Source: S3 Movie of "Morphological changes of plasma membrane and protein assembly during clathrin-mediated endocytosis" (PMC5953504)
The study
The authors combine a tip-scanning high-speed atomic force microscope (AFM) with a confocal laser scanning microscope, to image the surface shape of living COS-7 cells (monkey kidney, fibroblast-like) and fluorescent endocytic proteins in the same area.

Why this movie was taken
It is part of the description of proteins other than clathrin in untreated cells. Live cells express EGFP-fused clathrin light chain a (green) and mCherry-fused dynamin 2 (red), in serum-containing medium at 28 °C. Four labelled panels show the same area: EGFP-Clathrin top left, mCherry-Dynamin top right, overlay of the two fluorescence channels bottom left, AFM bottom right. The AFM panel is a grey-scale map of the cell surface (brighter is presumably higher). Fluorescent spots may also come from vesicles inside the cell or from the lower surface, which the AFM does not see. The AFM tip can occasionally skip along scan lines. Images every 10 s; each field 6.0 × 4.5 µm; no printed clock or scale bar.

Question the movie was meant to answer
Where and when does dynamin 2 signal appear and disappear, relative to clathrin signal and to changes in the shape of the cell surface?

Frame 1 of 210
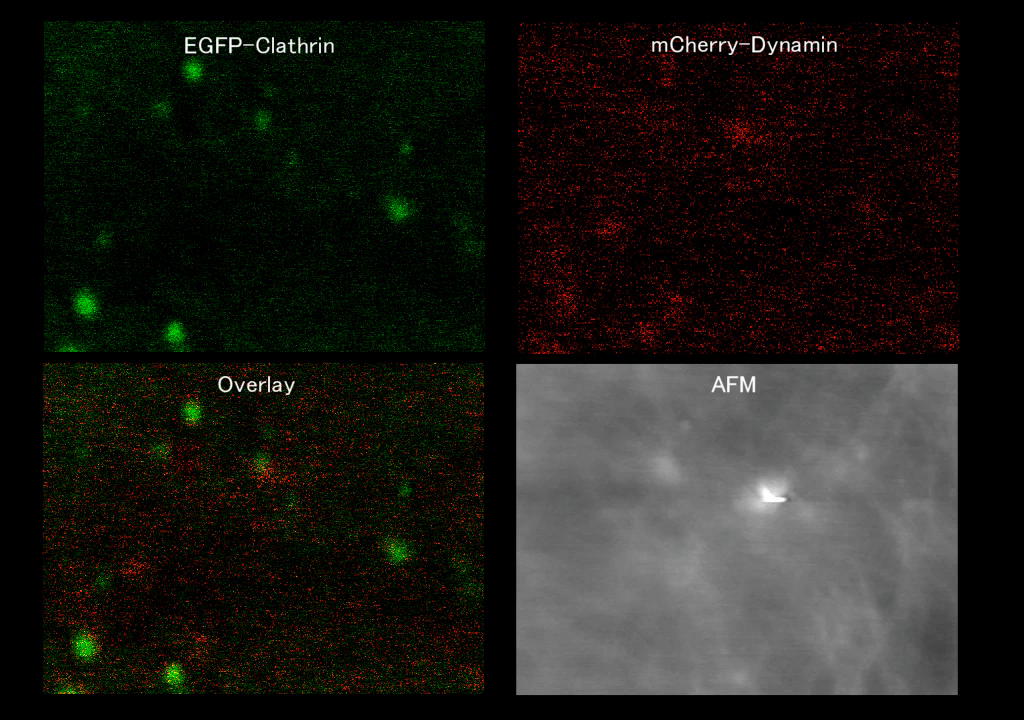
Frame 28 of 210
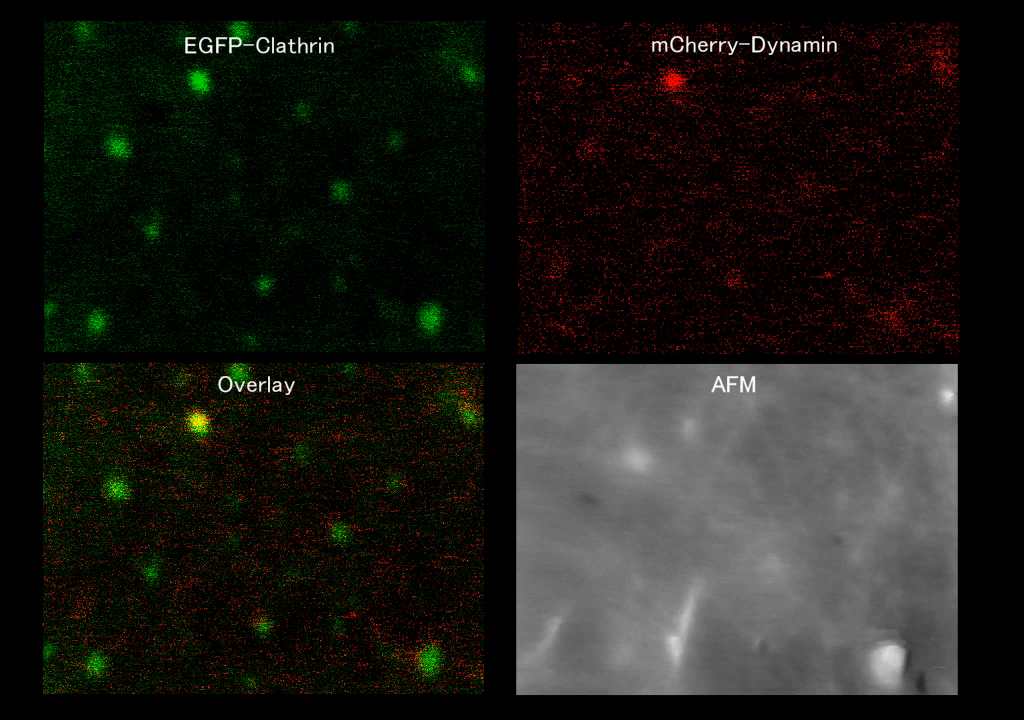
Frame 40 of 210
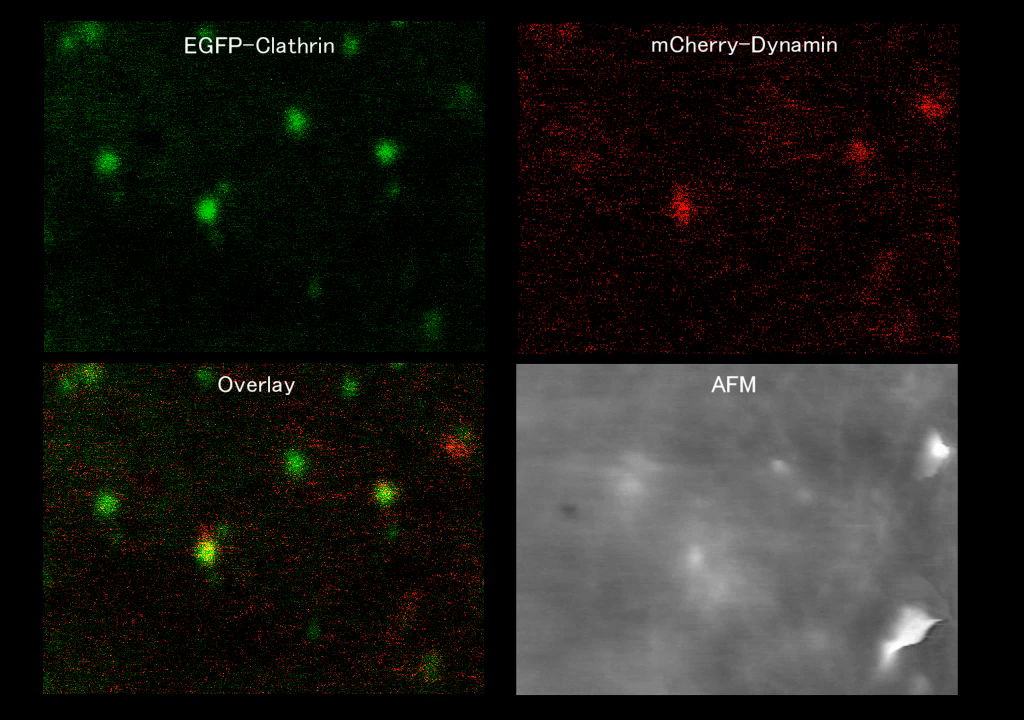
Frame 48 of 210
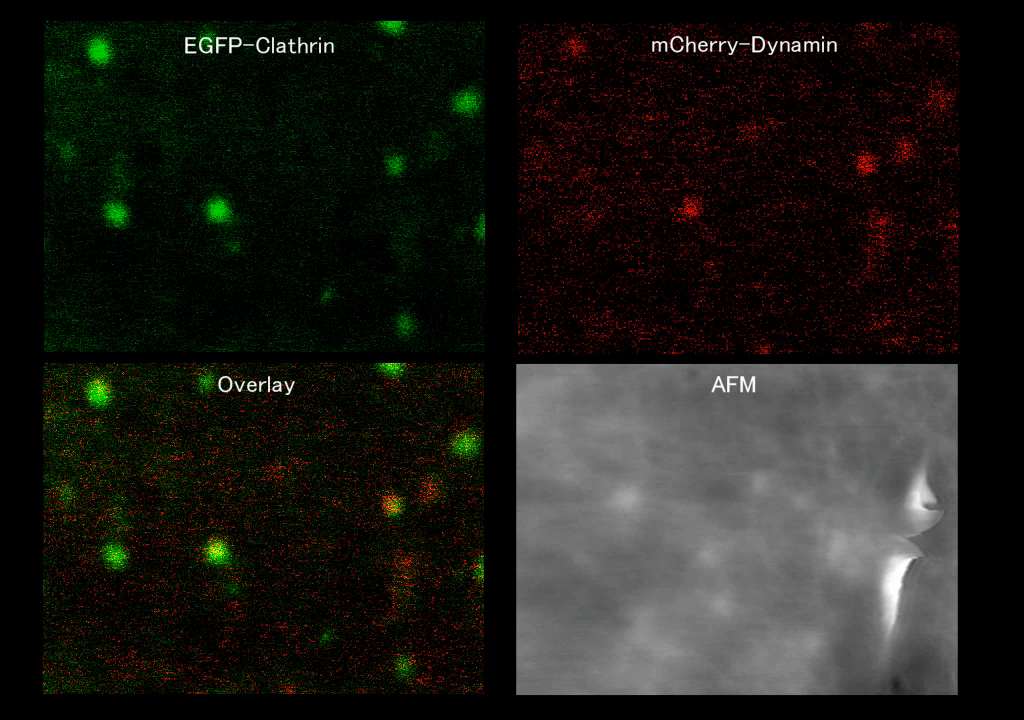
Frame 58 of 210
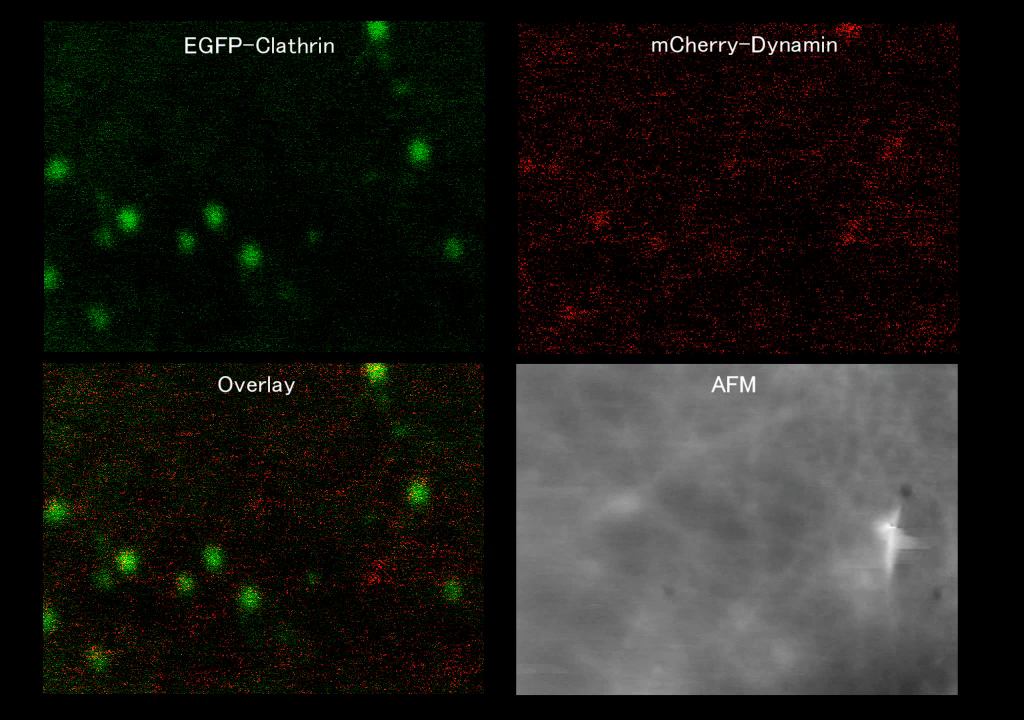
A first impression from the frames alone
Large, short-lived dynamin 2 patch over a broad swelling without clear clathrin. Seen in frames: at frame 24 dynamin 2 forms an irregular patch several times wider than the spots at pits. No matching strong clathrin is visible, and the AFM shows a broad swelling at nearly the same place. Both are gone or much weaker at frame 28. Established: dynamin participates in some clathrin-independent uptake and in actin remodelling. Inference: this could be a clathrin-independent uptake event, a failed ruffle or a local actin burst. It resembles neither the sharp pit bursts nor the travelling folds.

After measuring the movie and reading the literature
Dynamin patch on a short-lived cell-surface bulge
In one clear event, the membrane-pinching protein dynamin 2 flared over a wide patch of cell surface without clathrin, and the surface there bulged and sank back within about a minute, perhaps as a small ruffle that never grew into a fold.

Needed but impossible here: an actin or PIP3 marker, a cargo, an mCherry-only control and a second dynamin-labelled movie. The cause is therefore inferred, and the claim covers one clear event in one field.

Dynamin 2 usually forms compact spots on clathrin pits, median area 0.06 µm². At frames 22-26 it instead spreads over 0.55 µm², becomes irregular and is nearly gone by frame 27. Clathrin is at background when dynamin rises. The first reader's description holds, with an onset two frames earlier.

The surface bulges from frame 22, peaks at frame 24 and is flat by 27-28, one frame behind dynamin. Alignment matters, so I used a pit that opened next to the site at frames 32-36. It lies about 0.3 µm right of its clathrin spot. With that shift, the AFM transient at the patch exceeds all 4,000 random site-times away from folds, and no other frame at that place matches it; without shift p is 0.0015. Searching for swellings without looking at dynamin found 18; this one is the largest and has the most dynamin. Against this, 11 of the 18 have no raised dynamin, an earlier test with folds in the null gave p = 0.12, and the shift comes from one pit, while the paper's own example is offset by only 20-55 nm. The second large patch, frames 130-134, does not clearly match a swelling (p = 0.27 shifted, 0.027 unshifted).

Away from clathrin, dynamin is enriched at large moving folds in three of three time segments, far more than the clathrin channel. Four weaker clathrin-poor patches all have a fold nearby. The best reading, about 55%, is a ruffle-type burst on the dorsal surface that never became a fold. Clathrin-independent uptake, about 25%, cannot be separated from it without cargo.

The paper describes dynamin only at pits. Fig 3, S7, Fig 5, Fig 8, S3, S8 and S10 show no dynamin on a broad swelling. The nearest opened paper, PMC6593877, states that dynamin 2 colocalises with roots of dynamic protrusions and links it to dorsal ruffles. What is left as new is one broad, expanding, clathrin-poor patch with a matching swelling, and a possible order of dynamin, bulge, then pit that needs more events.

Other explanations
1. Clathrin-independent uptake (macropinocytic cup, endophilin or IL-2-receptor type), about 25%. For: dynamin, little clathrin, bulge collapses. Against: no AFM opening or vacuole seen. No cargo, so it cannot be separated from a ruffle and may overlap with one.
2. Lower-surface or internal patch with chance AFM overlap, about 7%. For: the confocal cannot exclude it; the local-maximum test gave p = 0.12; the second event fails to match. Against: p = 0.0002 with pit-based shift, 0.0015 without, and largest of 18 swellings found blind to dynamin.
3. More cytoplasm in the focal plane, about 3%. Against: clathrin-channel background does not rise at f22-23.
4. Early or failed clathrin pit, about 5%. For: a clathrin spot forms at the patch edge from f28 and an AFM pit opens by f32. Against: the patch is about nine times the usual spot area and precedes clathrin.
5. Tip-induced bulge, about 4%. No scan-free control exists; dynamin peaks before the AFM peak and no streak is seen.
6. Noise or duplicated frames, under 1%: five consecutive frames, over 10 SD, no duplicates.

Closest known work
PMC6593877 (opened, passages read): combined ion-conductance topography and confocal. States that the group's 2012 work showed DNM2-GFP at the roots of highly dynamic microvilli-like protrusions; reports reduced ruffle area with one DNM2 mutation (p.R522H, P = 0.012; p.R465W not significant, P = 0.083); and cites dynamin in dorsal ruffles, macropinocytosis and protrusion-assisted IL-2 receptor uptake. Same: dynamin 2 at topographically seen protrusions in living cells. Left as new: one broad, expanding, clathrin-poor patch with a matching low swelling that collapses, resolved at 10 s.
Tried, not open: PMC3352948 (Shevchuk 2012), PMC4557667 (Basquin 2015), PMC151578, PMC3341161; the 2012 paper could already hold a similar case.
Abstract openings only: PMC10393992, PMC8355319, PMC3857171.

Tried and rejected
Ring around the swelling: the patch looks arc-like at f24, but the nearby pit gives an AFM-to-fluorescence shift of about 0.3 µm to the right, which puts the patch on the swelling. Population-wide registration from AFM pits was inconclusive for f1-62 (f1-30: 20 pits, implausible -36, 30 px; f31-62: below the shifted null), gave (0, 6) px for f63-120 and f151-210, and (0, 12) px, just under its null maximum, for f121-150. An earlier average also resolved pits only for f141-210.
Second event as a replicate: p = 0.46 at shift (5, 12), 0.058 unshifted, 0.0036 at a post hoc left shift in the wrong direction; 0.27 and 0.027 in the final test. The blind swelling search did list a swelling there at f134 (19.4, dynamin 33.9), after the dynamin peak. Rejected as a clear repeat.
Depression at f28: within pre-event values. Epsin haze at f60: listed by neither detector. Caveolin detections: mostly persistent spots, no negative control.

